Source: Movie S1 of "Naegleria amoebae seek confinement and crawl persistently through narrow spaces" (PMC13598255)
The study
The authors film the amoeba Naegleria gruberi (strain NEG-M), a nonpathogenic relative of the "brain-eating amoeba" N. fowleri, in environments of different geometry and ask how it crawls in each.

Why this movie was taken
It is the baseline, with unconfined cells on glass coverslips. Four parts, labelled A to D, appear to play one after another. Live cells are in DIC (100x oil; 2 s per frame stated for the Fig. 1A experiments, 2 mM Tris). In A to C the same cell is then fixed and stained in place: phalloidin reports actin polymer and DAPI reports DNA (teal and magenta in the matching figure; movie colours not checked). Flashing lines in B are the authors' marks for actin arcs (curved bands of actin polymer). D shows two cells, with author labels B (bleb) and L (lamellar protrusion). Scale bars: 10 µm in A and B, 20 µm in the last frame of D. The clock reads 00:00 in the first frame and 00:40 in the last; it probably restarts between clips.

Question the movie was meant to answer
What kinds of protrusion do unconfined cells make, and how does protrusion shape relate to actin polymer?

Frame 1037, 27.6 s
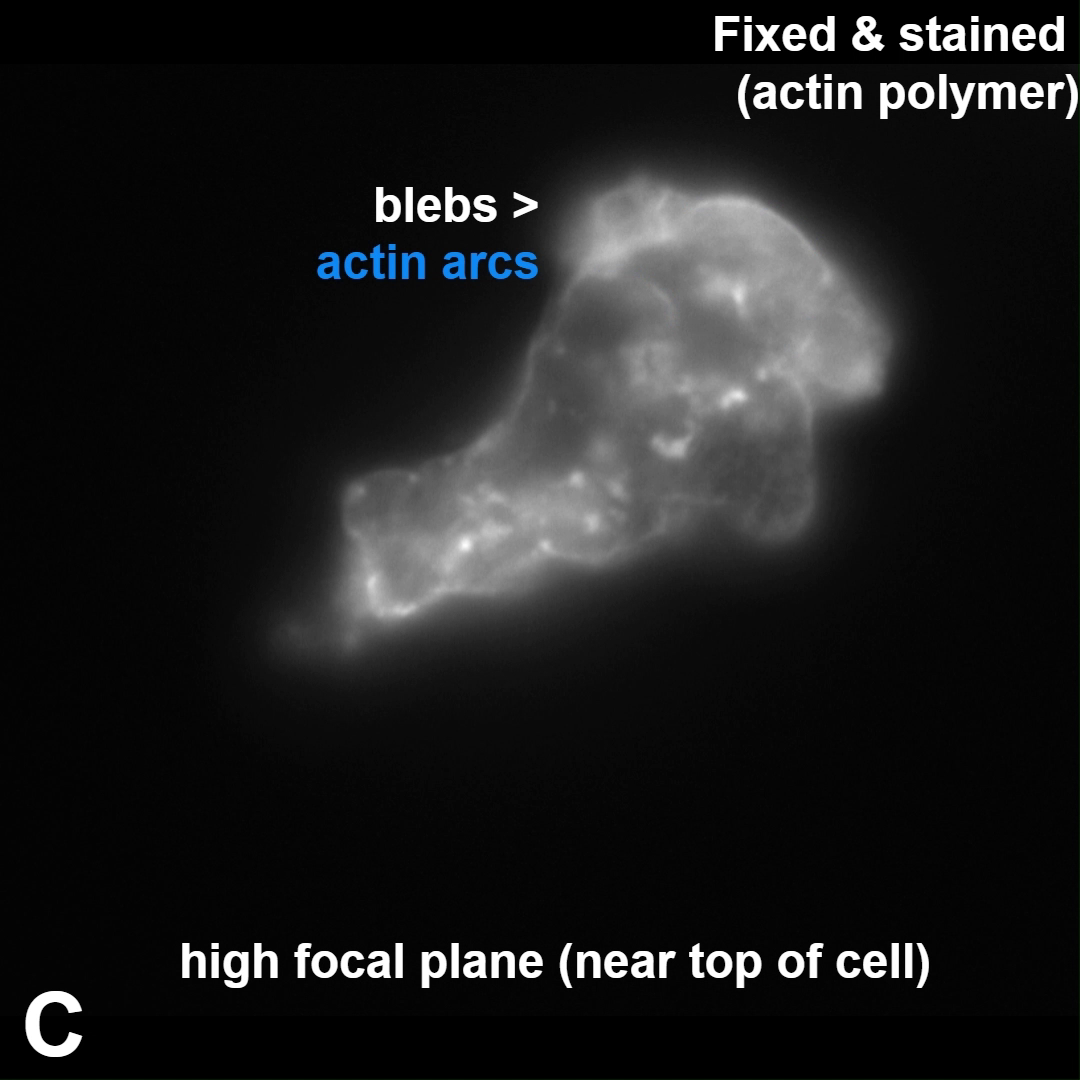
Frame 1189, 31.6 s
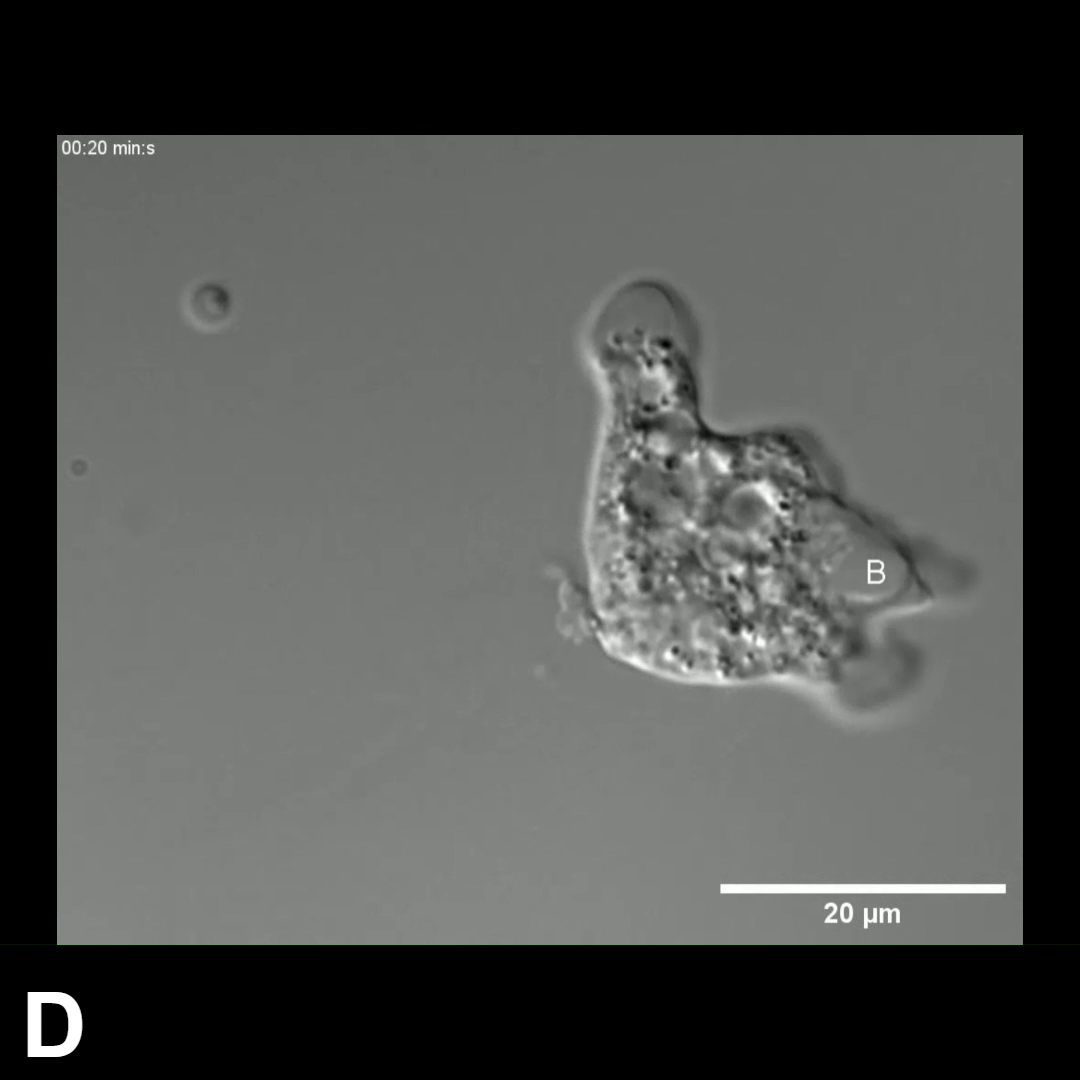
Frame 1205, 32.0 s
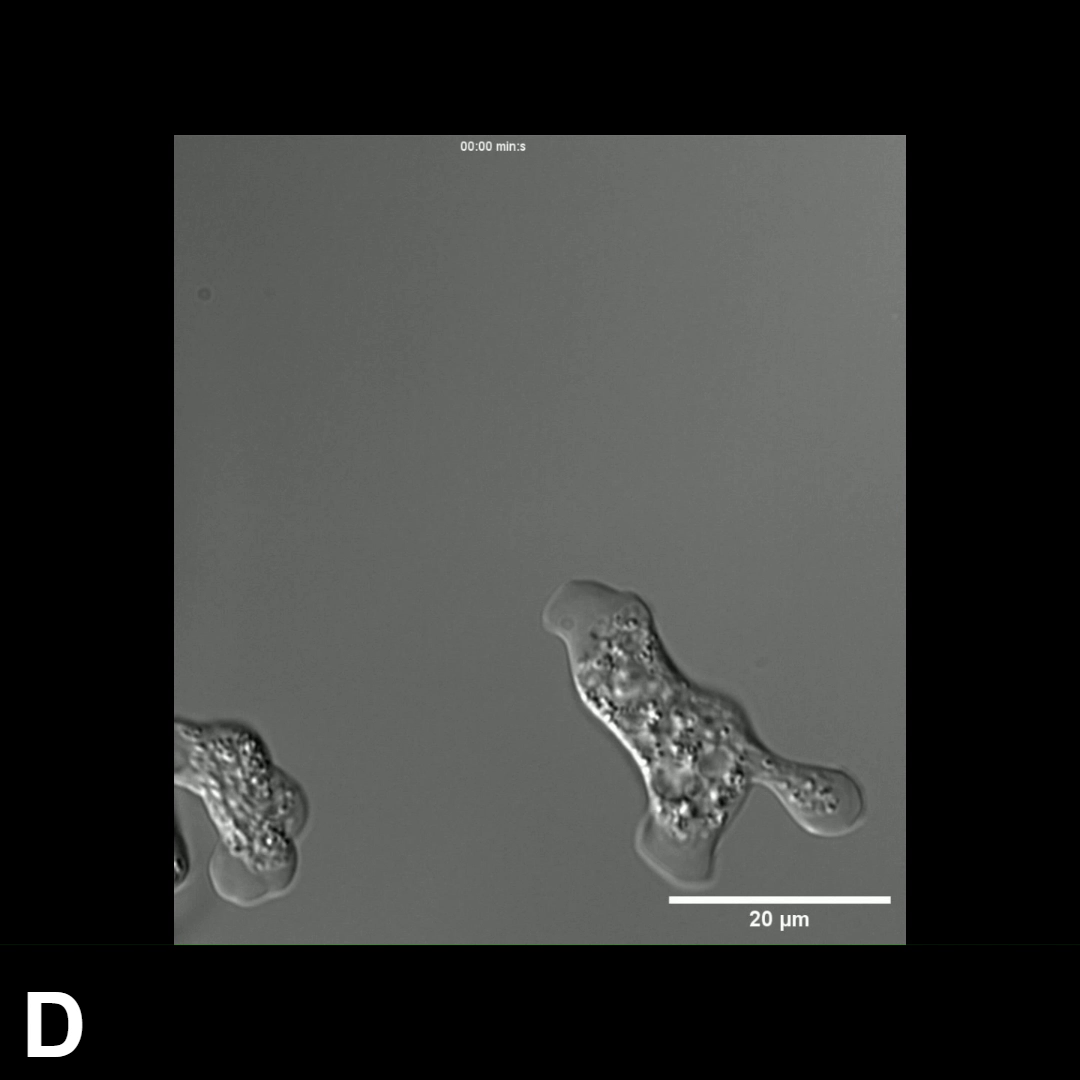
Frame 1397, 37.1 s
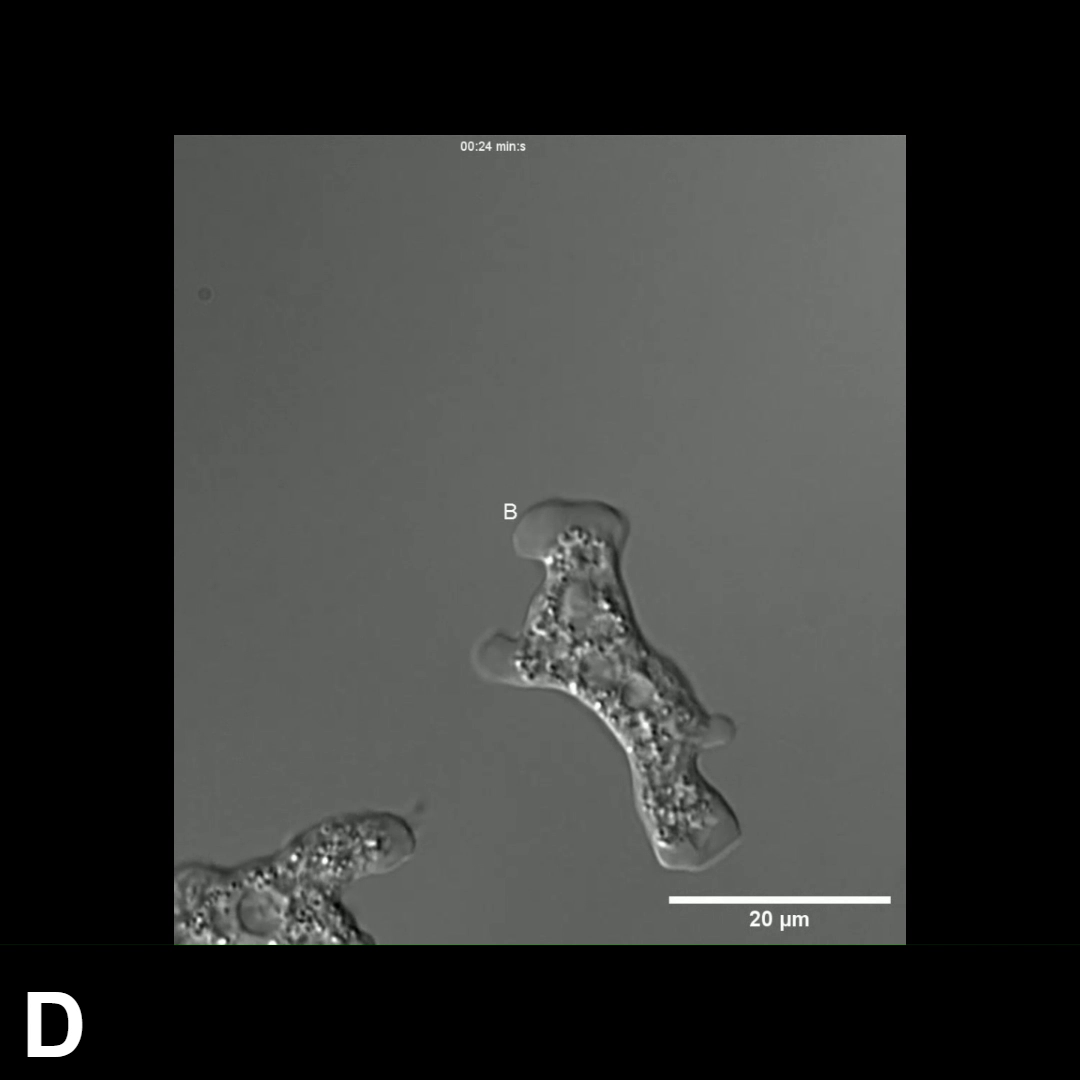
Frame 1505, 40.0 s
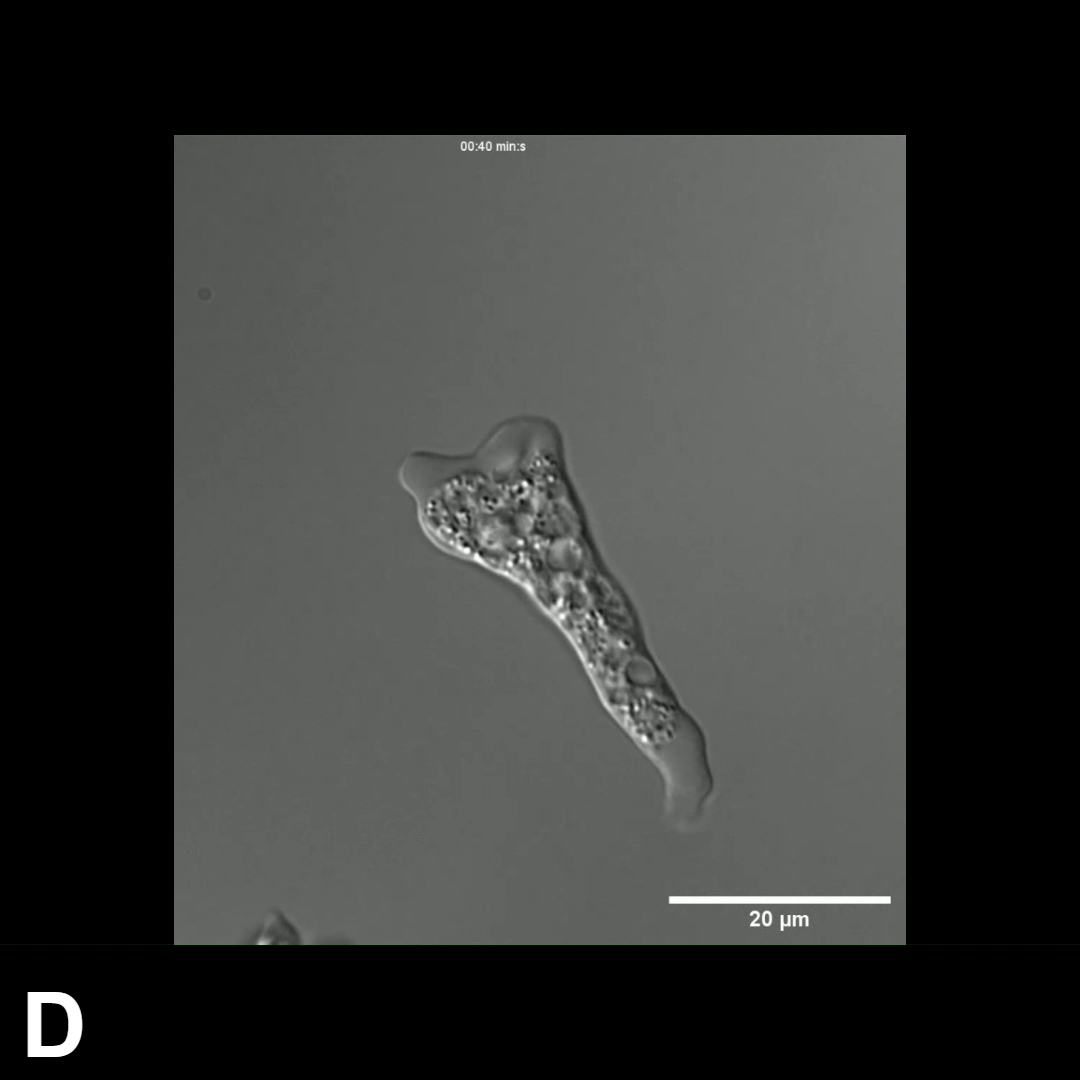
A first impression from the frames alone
The same front site alternates between bleb and lamella within seconds. Seen: rounded domes marked B at clip 8–10 s become an angular sheet by 12 s (marked L at 14 s). Another dome appears by 20 s, and the bulge at its side merges into a broad rim marked L by about 30–34 s, before a new rounded dome leads at 40 s. Inference: bleb and lamella may be successive states of one site, with a detached membrane recruiting a cortex that then grows as a sheet. In other cells blebs rebuild cortex within seconds, so the timing is plausible. D has no stain, so the conversion is by outline only.

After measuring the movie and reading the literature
Amoeba front switches between bubbles and sheets
The crawling amoeba's front changes between rounded bubbles and broad angular sheets within seconds, as the authors already say, but only one of the two marked changes looks as if a bubble itself went on as a sheet; in the other, most of the sheet filled the gap between two bubbles.

Limits first. Whether a dome becomes a sheet by rebuilding actin needs actin in the same protrusion over time. That cannot be tested here: this clip is unstained, frames are 2 s apart, and the paper says live actin imaging in Naegleria is currently impossible. What follows is outline only, from two labelled events in one cell.

An unconfined Naegleria on glass makes smooth round domes, called blebs, and broader angular or ruffled sheets, called lamellar protrusions. The first reader proposed that one front site alternates between them.

The alternation at the front is real, but the site is not always the same. In the first event the two B labels mark two different protrusions, at the top at 8 s and on the left at 10 s; the L at 14 s sits by the hollow between them. From 10 to 12 s both protrusions nearly stopped (-0.1 to +0.4 µm) while the hollow moved 1.8 to 2.6 µm outward. This sheet is therefore largely a bridge. Against a pure bridge, the top dome's tip became pointed and advanced again by 0.8 to 0.9 µm over the next 2 s.

In the second event a dome bulges left at 24-28 s, the hollow beside it fills by 30 s (+2.0 µm on one ray), the dome edge moves about 1 µm too, and the broad rim then advances at about 0.9 µm/s until 34 s before slowing. That suits a dome continuing as a sheet, though a neighbouring sheet could have absorbed it. So 1 of 2 events fits same-site conversion well, and 2 of 2 include notch filling. Speed does not decide: domes grew at 1.4 and then 0.6-0.7 µm/s, spanning the sheet's speed. The dome that leads at 40 s arose beside the sheet.

By eye, part C shows a front going angular and round repeatedly; the first amoeba of D shows the two forms side by side. Movies S2 and S3 did not permit a test.

The paper already reports the finding in both directions, citing Movie S1 C and D, and its legend presents D as cells that switch. Fig. 1's image was not available; its legend, the supplement's text and Fig. S2 were examined. The nearest related work opened beyond it is the Dictyostelium study showing blebs prefer concave membrane. The remaining detail, notch filling, is two events in one cell and does not amount to a finding. Faster DIC of many cells, fixed and stained within seconds of a switch, would test it.

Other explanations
(1) Neighbour fill-in: a sheet grows between or beside domes and absorbs them. For: event 1 notch +1.8 to +2.6 µm while domes moved 0.4 µm or less; event 2 notch +2.0 µm. Against: in event 2 the dome edge moved too (+0.9 to +1.1 µm) and the rim then advanced from it; in event 1 the dome tip advanced again after 12 s. About 0.65 for event 1, 0.4 for event 2.
(2) The event 1 'L' edge is another bleb in the concavity. For: a fast step then a near stop; Dictyostelium blebs prefer concave membrane. Against: straight angular outline, the authors' L label, overlapping speeds that decide nothing. About 0.25; needs actin.
(3) Overlap in depth: bleb above, sheet below, in one DIC plane. For: the legend of part C reports an actin-rich lamella low and bleb-like cortex high in one cell. Against: not visible as two edges in most frames. About 0.3, not exclusive of the others.
(4) Artefact of editing, drift or segmentation. Against: regular 2 s steps; event 1 jump present in all four settings and visible directly; a stage shift would not move the notch and leave both flanks still. For: no fixed mark could be tracked, and settings failed at 30 s. About 0.03.

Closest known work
Nearest: PMC13598255 (opened), the source: same cells, same claim in both directions; it does not measure edges or separate same-site from neighbouring-site events. PMC12687775 (opened at passages): its preprint, same.
PMC5532237 (opened at passages): Dictyostelium blebs form preferentially from concave regions, on flanks of pseudopods; same geometry, but blebs rather than sheets, with an actin marker and under agarose.
PMC5010735 (opened at passages): zebrafish progenitors alternate runs with actin-rich protrusions and tumbles with more blebbing; cell-level phases, not one site in seconds.
PMC3989058 (review, opened at passages): blebs and lamellipodia in combination; Walker cells switch at once with adhesion.
PMC9337749 (review, opened at passages): roles of blebs; cites Bergert 2012.
PMC5800805 (opened, none of the searched words matched). PMC5461030 (not opened; search listing only).
Zatulovskiy 2014 and Bergert 2012, the likely closest on interconversion, are cited there but were not returned by my searches and not read.
Left as new: only the measured notch filling, 2 events in 1 cell.

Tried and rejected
First segmentation missed faint sheet edges at 12-20 s and was replaced. The drift check did not lock onto a fixed mark. Front solidity rose 0.82 to 0.89 at 10-12 s, as notch filling predicts, but in event 2 it rose gradually from 24 s (0.84, 0.89, 0.92, 0.96 by 30 s), so it does not mark a sudden switch. Speed as a way to tell dome from sheet failed because the ranges overlap. Part C contours were too noisy to quantify. Automatic label search in Movie S3 mainly found bright cell parts.

